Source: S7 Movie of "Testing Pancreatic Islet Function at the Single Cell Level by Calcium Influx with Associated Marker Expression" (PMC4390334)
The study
The authors image calcium in intact, isolated pancreatic islets during repeated glucose challenges, then fix and stain the same islets for insulin, NKX6.1 and glucagon to relate each cell's calcium trace to its cell type.

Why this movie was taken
It is a close-up of a single cell in an intact islet from a wild-type (ICR) mouse. The caption calls it a β cell, positive for insulin and NKX6.1 in later staining; one passage of the text instead cites this movie for an α cell, so the identity is slightly unsure. Green is the dye Fluo-4, brighter when calcium rises. The yellow circle presumably marks the cell of interest; the rest is neighbouring islet. Widefield zoom microscope, 70X setting. Solutions alternate 2.5 and 15 mM glucose (low-high-low-high-low-high), then 30 mM KCl in low glucose: seven steps of about 5 min, 18 images each, 17 s apart, 126 in total, with pauses for solution changes. No clock or scale bar in the frames.

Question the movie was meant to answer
Does calcium in the circled cell change over the sequence of solutions, and if so when?

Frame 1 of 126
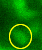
The circled cell, probably an insulin-secreting β cell, sits among coupled neighbours in an intact mouse islet and begins in 2.5 mM glucose, a fasting-like level. In β cells generally, glucose enters through GLUT2, glucokinase commits it to metabolism, and the rising ATP/ADP ratio closes KATP channels. The membrane then depolarises, voltage-gated calcium channels open, and the calcium influx triggers insulin granule release; gap junctions help neighbours fire together. Low glucose should leave KATP channels open and a β cell quiet, whereas an α cell is often active here, so the cell's behaviour can bear on its uncertain identity. Alternating 2.5 and 15 mM glucose tests whether this metabolic chain works repeatedly, and KCl finally depolarises the membrane directly, bypassing metabolism.

At this starting point the cell holds a modest, diffuse Fluo-4 signal through its body, consistent with resting cytosolic calcium. Some neighbouring tissue is brighter, which could mean higher calcium, but Fluo-4 is not ratiometric, so uneven dye loading or out-of-focus light from cells above and below could do the same. One frame cannot show whether the cell is silent or between calcium pulses; it provides the baseline against which its own later changes can be judged.

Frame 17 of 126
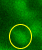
The circled cell stays at resting calcium through nearly all of the first 2.5 mM glucose step, about 4.5 minutes. Its Fluo-4 signal remains diffuse and varies only slightly between images, with no sustained rise. This fits a β cell whose open KATP channels hold the membrane too negative for voltage-gated calcium channels to open. It gives no support to an active α cell, but does not exclude one: images 17 s apart can miss brief spikes, and some α cells are quiet.

The brighter tissue above it behaves differently, fading gradually to a level near that of the circled cell, while the neighbour beside it brightens slightly. Uniform bleaching would not produce this mix. Those upper cells may be clearing calcium, through membrane and ER pumps, as they settle into low glucose after earlier handling, but dye loss or a small focus shift could contribute. The circled cell's steadiness makes it a usable baseline for the coming 15 mM step.

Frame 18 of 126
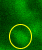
The circled cell ends the first 2.5 mM glucose step still at resting calcium. Its Fluo-4 signal is about as strong and diffuse as 17 s earlier, and the neighbouring cells hold their levels too. The cell body has not measurably moved, so a slightly different patch of brightness within it is no more than image-to-image variation, with no local calcium rise.

By the planned schedule this is the last image before 15 mM glucose, so no response is expected yet. In a β cell, extra glucose must first be taken up and metabolised before enough KATP channels close to depolarise the membrane; in mouse pancreas slices the first β cells of an islet took a median of 93 s (PMC3554663). A real response should therefore appear as a rise well above this variation, after a delay, and probably in coupled neighbours as well.

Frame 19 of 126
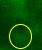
The circled cell enters its first 15 mM glucose step with about 40% less Fluo-4 signal than before, the opposite of calcium influx. Its neighbours dim with it, while the dark spaces between them change little, so the cells now barely stand out. This comes across the solution-change pause, whose length is not shown, so the fall cannot be timed.

One real possibility is known from other β cell work: before KATP closure depolarises the membrane, new ATP fuels SERCA pumps that move cytosolic calcium into the ER, giving a brief dip ("phase 0"). A shared dip would suit cells meeting glucose together. However, the outlines of the upper cells no longer match the previous image well, so the islet probably shifted or lost focus during the exchange. The unchanged dark spaces argue against a dimmer lamp as the main cause. The dip is therefore only a guess, and the new level, rather than the low-glucose one, is the safer baseline for judging a rise.

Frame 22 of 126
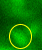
The circled cell now fires its first clear calcium response to 15 mM glucose. Its Fluo-4 signal jumps within one 17 s interval back to about its earlier low-glucose level, then keeps climbing in each of the next two images to well above it, more than doubling from the post-exchange level in about 51 s. This fits KATP closure depolarising the cell enough to open voltage-gated calcium channels, probably with some ER release adding to the influx.

Tissue just below brightens with the cell, while the cells above rise more gradually and the neighbour beside it rises clearly only by the latest image, about 34 s after the first jump. That staggered order argues against refocusing or a lamp change as the main cause. Gap junctions may be passing depolarisation between cells, or each may be reaching threshold at its own time; in mouse islet slices β cells typically followed the first responder by tens of seconds (PMC3554663).

The dip followed by a rise is compatible with phase 0, without proving it. Activation by glucose favours a β cell over an α cell. The true delay remains unknown because the pause hides when glucose arrived.

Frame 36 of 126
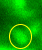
The circled cell keeps its calcium raised to the end of the first 15 mM glucose step, about 4 minutes after the previous note. The Fluo-4 signal climbs further in the first minute or so, then wavers around a slowly rising plateau and is near its highest in the last two images. The upper cells also rise through the step and end at their brightest.

On top of this plateau the cell drops by roughly 5 to 10% in several separate images, the deepest about 50 s into this interval and shallower ones later. The neighbour, the upper cells and the tissue below drop in the same images, by different amounts. In low glucose such image-to-image changes were only about 1%, so a flickering lamp is unlikely. Coupled β cells in isolated mouse islets fire together in fast calcium oscillations, 2 to 7 per minute (PMC3554663), and images 17 s apart would catch these as scattered peaks and troughs; that is probably what is seen here, though brief focus shifts could add to it.

Sustained glucose metabolism probably keeps most KATP channels closed, so calcium entry continues to outpace clearance. Shared timing suits gap-junction coupling, and the sustained activation further favours a β cell.

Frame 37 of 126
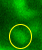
The circled cell should now be shutting down its calcium entry as glucose returns to 2.5 mM for the second low step, but this image cannot show that independently. Its fine grain matches the first image of the movie, apart from a slight shift, so it is the same exposure shown again. The lower Fluo-4 signal, about 30% below the end of the 15 mM step, is simply the opening low-glucose level.

The file does not say which position is the original. The upper cells are still bright here, as cells that had just left high glucose might be, so the image could truly belong to this step and the opening of the movie be the copy; that is a guess.

In a β cell, less glucose metabolism lowers ATP/ADP, so KATP channels reopen, the membrane repolarises, voltage-gated calcium channels close, and pumps in the plasma membrane and ER clear the remaining calcium. Whether and how fast that happened here is not recorded by this image with any certainty.

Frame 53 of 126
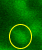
The circled cell appears to stay at low calcium through the second 2.5 mM glucose step, but this is not a second observation. Every image here repeats, in order, the matching image of the first low-glucose step, down to its grain. The slight downward drift of the cell's Fluo-4 signal, the fading of the upper cells and the small brightening of the neighbour are therefore the same events seen before, not a reproducible pattern.

Only one low-glucose period has really been recorded so far. If these images truly belong here, the upper cells' slow fade could be calcium clearing after high glucose, and the opening of the movie would lack its own baseline; if they belong at the start, the recovery from the first challenge is missing. The bright start and slow fade of the upper cells suit the first reading, but do not prove it. Reopened KATP channels would be expected to hold a β cell below the threshold for calcium entry in either case.

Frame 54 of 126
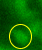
The circled cell ends the nominal second 2.5 mM glucose step at the same low calcium level as the first, because this image repeats the last image of the first step. Its Fluo-4 signal and those of the upper cells and neighbour are unchanged from 17 s earlier, so within the one low-glucose record that exists no cell shows a new calcium rise.

By the schedule, 15 mM glucose returns next. If the metabolic chain is intact, the cell should rise again after a delay. The level just after the exchange will be a safer baseline than this one, because the preceding image may come from another step, and because the first exchange to 15 mM coincided with dimming of the cells.

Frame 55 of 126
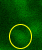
The circled cell meets its second 15 mM glucose step at low calcium and shows no influx yet. This is the first new image since the 15 mM plateau, and the cell's Fluo-4 signal is less than half its level there. The cell must therefore have switched off its calcium entry in between, even though the low-glucose images shown were repeats.

The signal also lies about 29% below the preceding image, and the neighbour and upper cells are lower by about a quarter. A dip on entering high glucose would suit phase 0, in which new ATP drives SERCA to pull cytosolic calcium into the ER before KATP closure depolarises the membrane. But the preceding image may not truly precede this one, and the darker areas also lose some signal, so bleaching, lost focus or a lamp change remains at least as likely. The hidden pause again prevents timing. If the metabolic chain still works, a delayed rise from this lower level should follow.

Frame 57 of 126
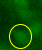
The circled cell is still waiting at low calcium about 34 s into the imaged part of the second 15 mM glucose step. Its Fluo-4 signal stays near the reduced level it entered with, and the small shifts within its body are no larger than the usual flicker. The upper cells and the neighbour beside it hold steady too, so no coupled cell is visibly leading a response.

In a β cell, glucose metabolism is probably still raising ATP/ADP without having closed enough KATP channels to reach the threshold for calcium entry. At the matching point of the first challenge, calcium had already jumped, so this response appears later relative to the first image. That does not show slower metabolism, because the pauses may differ in length. The lasting low signal fits continued SERCA uptake into the ER, but equally an optical drop at the exchange.

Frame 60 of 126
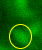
The circled cell answers its second 15 mM glucose challenge, so its metabolic chain can be switched on again after a rest. Its Fluo-4 signal rises about 51 s into the imaged part of this step, slips back slightly 17 s later, then climbs to a clearly higher level. KATP closure has probably depolarised it past the threshold for voltage-gated calcium entry, and the stutter may be an early calcium pulse partly cleared before stronger firing.

The upper cells and the neighbour beside it rise, sag and rise again in the same images. That neighbour lagged in the first response but now jumps with the circled cell, and relatively strongly, as gap-junction coupling could allow. Darker areas follow the same pattern weakly, so scattered light or a brief focus or lamp change may contribute. However, the circled cell clearly surpasses its first rise while the neighbour only about regains its own, which a uniform optical change would not explain. A repeated glucose response further favours a β cell.

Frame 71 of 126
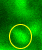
The circled cell builds its second 15 mM glucose response into strong, sustained calcium elevation. Its Fluo-4 signal climbs steeply over about 68 s after the previous note, then holds high for roughly two minutes, rising by about another 10% by the latest image and reaching about twice its level before the response. Calcium entry through voltage-gated channels probably now outpaces extrusion and ER uptake until the two settle near balance, with KATP channels kept mostly closed by continued metabolism.

The upper cells, the neighbour beside it and the tissue below rise over the same first minute and also stay high. Small dips of a few per cent again fall in the same images in all of them. They are shallower in the circled cell than in the first challenge but larger than its low-glucose variation, as undersampled oscillations shared through gap junctions would give. Common glucose exposure would also align the slower rise. Darker areas brighten a little, probably from scattered light, but far less than the cell bodies. Fast bursts within this plateau cannot be resolved at 17 s sampling.

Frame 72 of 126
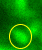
The circled cell ends the second 15 mM glucose step with its calcium still fully raised. Its Fluo-4 signal is as strong as 17 s earlier and fills much the same part of the cell. The neighbour beside it and the upper cells look slightly weaker in places, but this is within the usual flicker or a slight islet movement, so no cell is convincingly switching off. Continued glucose metabolism is probably still keeping KATP channels closed enough for calcium entry to match clearance.

By the schedule, this is the last image before 2.5 mM glucose returns. The cell has now finished both high-glucose steps active, so its response lasts as long as the stimulus rather than running down, as expected of a β cell. If glucose is what holds the calcium up, it should fall across the coming exchange and stay low; the first image alone may again include an optical dimming.

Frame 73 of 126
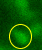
The circled cell has switched off much of its calcium entry as the islet returns to 2.5 mM glucose for the third low step. Its Fluo-4 signal drops by about 30% from the plateau that closed the 15 mM step, yet its body still stands out, so calcium may not be fully cleared. As glucose metabolism slows, falling ATP/ADP should reopen KATP channels and repolarise the membrane, leaving pumps to remove calcium faster than it enters. This is the first return to low glucose shown by an image of its own rather than a repeat.

The neighbour beside it and the upper cells fall by about a third, the tissue below by more, so the upper cells are now at about the circled cell's level or below. In mouse islet slices the first β cells took about three minutes to deactivate after glucose was lowered (PMC3554663), so the unseen pause was probably long, or this larger glucose step acts faster.

Darker areas lose a fifth to a third of their signal, partly because less light scatters from quieter cells; an optical drop may exaggerate the fall. A lasting low level would confirm deactivation.

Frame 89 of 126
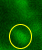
The circled cell stays deactivated through the third 2.5 mM glucose step, about 4.5 minutes. Its Fluo-4 signal drifts down by only about 9% from the level reached across the exchange and never rebounds, so the fall there was mainly a real loss of calcium entry. The shared dips seen in high glucose are gone too, and the cell again varies by only about 1% between images. KATP channels are probably open enough again to hold the membrane below the threshold for voltage-gated calcium entry, while pumps clear what remains. This is the one low-glucose recovery after a challenge recorded in unrepeated images, and with the low level before the second challenge it ties the cell's raised calcium to glucose, as expected of a β cell.

The neighbour beside it fades gradually by about 15%, more clearly than the circled cell, although it brightened slightly in the earlier low-glucose images. That brightening was therefore not a fixed response to low glucose. The upper cells fade by about a tenth. Slow calcium clearance could explain these declines, but with every cell drifting down, bleaching, dye loss or focus drift may contribute.

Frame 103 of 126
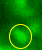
The circled cell answers its third 15 mM glucose challenge, so its path from glucose metabolism to calcium entry still works. Its Fluo-4 signal again drops on entering high glucose, by about a quarter, stays low for at least 51 s, and is only slightly up by about 85 s. It then climbs over the next two minutes to roughly twice that starting level and well above its low-glucose level. KATP channels have probably closed enough to open voltage-gated calcium channels, and entry now outpaces clearance.

This time the circled cell does not lead. Part of the upper tissue begins brightening at about 68 s and is clearly up by about 85 s, when the neighbour has risen modestly and the circled cell hardly at all; all then rise together, with shared small dips. In the first challenge the circled cell led. A changing first responder is known in islets, where the lead often passes to a nearby cell on restimulation (PMC9506623), and gap junctions could then recruit this cell.

The circled cell dims by another 6% or so after the exchange, as phase 0 ER uptake would give, but the dark areas fade by a similar fraction, so the dip stays unproven. Each response has started later relative to its first image, but hidden pauses prevent calling this slower metabolism. Three glucose activations strengthen the β cell reading.

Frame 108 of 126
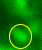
The circled cell holds its third glucose response as a plateau, keeping its calcium raised through the last 85 s of the 15 mM step. Its Fluo-4 signal stays near the level it had reached, a little below the first two plateaus, which could be bleaching or a slightly weaker response. Calcium entry and clearance are probably close to balance again, with metabolism keeping KATP channels mostly closed.

The cell still dips and recovers by about 5% from one image to the next, and the neighbour and upper cells do so in the same images. No large slow oscillation appears, but this shared wavering is several times larger than in low glucose and probably reflects fast synchronous oscillations that 17 s sampling cannot resolve. No cell is convincingly switching off.

By the schedule, this is the last image before 30 mM KCl in low glucose, so the cell has ended all three high-glucose steps active. KCl will arrive without a low-glucose rest, so the cell starts from raised calcium. If calcium stays high or climbs although glucose has fallen, direct depolarisation would be the likely cause, since low glucose alone quieted this cell in the preceding low step.

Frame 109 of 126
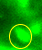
The circled cell now floods with calcium as 30 mM KCl arrives. High external potassium shrinks the potassium gradient, so the membrane depolarises even with KATP channels open, and voltage-gated calcium channels open without help from glucose metabolism. The Fluo-4 signal jumps far above the third glucose plateau and saturates across most of the cell body, so the true peak is hidden. The neighbour beside it, weaker just before, saturates over much of its body too, as does the tissue below; the upper cells rise less, with only one part saturating. This is as expected when KCl depolarises every cell directly rather than through gap junctions.

The one return to low glucose recorded in its own images quieted this cell, so KCl is the likely cause. Dark spaces brighten by about a quarter to a third, far less than the cells and probably from scattered light, which argues against a lamp change. The cell has also shifted slightly toward the neighbour, leaving its trailing edge darker, so movement or refocusing adds a little. The pause hides the rise time. The response shows working calcium channels and dye, but not cell identity, since KCl also raises calcium in α cells, though less than in β cells (PMC3471958).

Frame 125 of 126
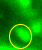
The circled cell stays depolarised by 30 mM KCl, but its calcium eases from the initial flood over about 4.5 minutes. Its saturated Fluo-4 area begins to shrink within the first images, losing about a fifth in 50 s, and is roughly halved by now; part of the body is still saturated, so calcium probably remains high. High potassium prevents normal repolarisation, so some voltage-gated channels probably keep admitting calcium while others inactivate, partly through calcium itself, and pumps regain ground. The shared wavering seen in 15 mM glucose has vanished, as expected when the membrane is clamped depolarised and cannot oscillate, although saturation would hide some of it. Bleaching or the small islet shift may contribute to the decline.

The cells do not fade in step. Part of the upper tissue brightens further over the first 50 to 85 s, then declines; the neighbour beside the circled cell weakens over about two minutes and then holds nearly level, while the tissue below stays bright. These differences argue against bleaching alone and suggest that each cell balances entry and clearance differently. Persistently high calcium in low glucose, which otherwise quiets this cell, strengthens the case for direct depolarisation.

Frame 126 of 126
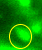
The circled cell ends the recording still depolarised by 30 mM KCl, with calcium probably still high. Its saturated Fluo-4 area is about the same as 17 s earlier, within the image-to-image variation of this step, and the neighbour beside it, the tissue below and the upper cells stay bright. Voltage-gated calcium entry probably still nearly matches clearance. The movie stops before KCl is removed, so recovery is not tested.

Across the sequence, this cell stayed quiet in low glucose, raised calcium after a delay in all three 15 mM steps, and responded most strongly to KCl. The quiet rests on two recorded low-glucose steps rather than three, since one is shown twice. That pattern fits a β cell that repeatedly couples glucose metabolism to calcium entry, and argues against a typical α cell, most of which oscillate in low glucose (PMC3471958). Calcium alone cannot settle identity, because α cells vary and widefield light from neighbours mixes in; the later insulin and NKX6.1 staining must decide it.

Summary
A β cell turns glucose into calcium: metabolism raises ATP/ADP, KATP channels close, the membrane depolarises, and voltage-gated channels admit calcium that triggers insulin release. The movie shows only the calcium; the upstream steps are known from other work. Times are imaged time, without the pauses.

The circled cell stayed at resting calcium through the first 2.5 mM glucose step (0–5 min). In 15 mM glucose its calcium jumped about 17 s after the first image and stayed raised, wavering by 5–10%, to about 10 min. The second low step (10–15 min) cannot be read separately, because its 18 images repeat those of the first, but calcium was low again when the second challenge began. That challenge gave a rise from about 16 min and a plateau to 20 min. The cell quieted again (20–25 min), then answered a third time from about 27 min. KCl (about 31–36 min) produced the largest rise, saturating Fluo-4 before partly easing. Neighbours broadly followed, suggesting coupling or shared exposure.

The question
Yes. The circled cell's calcium changes with the solutions: low in 2.5 mM glucose (frames 1–18 and 73–89; frames 37–54 are the first set again), raised after a delay in 15 mM (from about frames 20, 58 and 96, lasting to frames 36, 72 and 108), and highest in KCl (frames 109–126). The movie answers this clearly for direction and order, but only partly for timing and size, because pauses hide each exchange, one low step is a repeat, 17 s sampling misses fast spikes, KCl saturates the signal, and focus or movement affects brightness. Which position of the repeated images is original is unknown, so the first baseline or the first recovery is missing. The pattern favours a β cell. A glucagon-positive cell filmed for the same study in the companion movie instead shows brief single-image jumps in low glucose and only small glucose responses. Only the staining can settle identity.

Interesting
1. On the glucose plateaus the cells dip and recover together by several per cent between images, against about 1% in low glucose and in KCl. This probably reflects fast synchronous oscillations, 2–7 per minute in other isolated mouse islets (PMC3554663), caught too slowly to resolve. Confidence is moderate, since brief focus shifts could add. Imaging at one or more frames per second, with a gap-junction block, would test it.

2. The cells dim on entering 15 mM glucose, before every rise (frames 19, 55, 91–95). SERCA may be loading the ER with calcium first. Confidence is low: the images before frames 19 and 55 are the same repeated set, focus shifts at frame 19, and dark areas dim too at frames 55 and 91. A mock low-to-low exchange, a ratiometric sensor and SERCA block would test it.

3. The response starts later each time: about 17, 51 and 85 s after the first image. The cell may be slower to reach threshold after repeated challenge, or the pauses may differ. The order is fairly sure, the cause is not. Continuous perfusion with a tracer dye would time glucose arrival, and an ATP/ADP sensor would show whether metabolism slows.

4. The lead changes: the circled cell precedes its neighbour by about 34 s in the first response, they rise together in the second, and upper tissue goes first in the third. In other islets the first responder kept its place in only 35% of cases, often handing over to a near neighbour (PMC9506623). Confidence is low to moderate, given slow sampling and widefield blur. Fast confocal imaging with connexin 36 loss would test what sets the order.

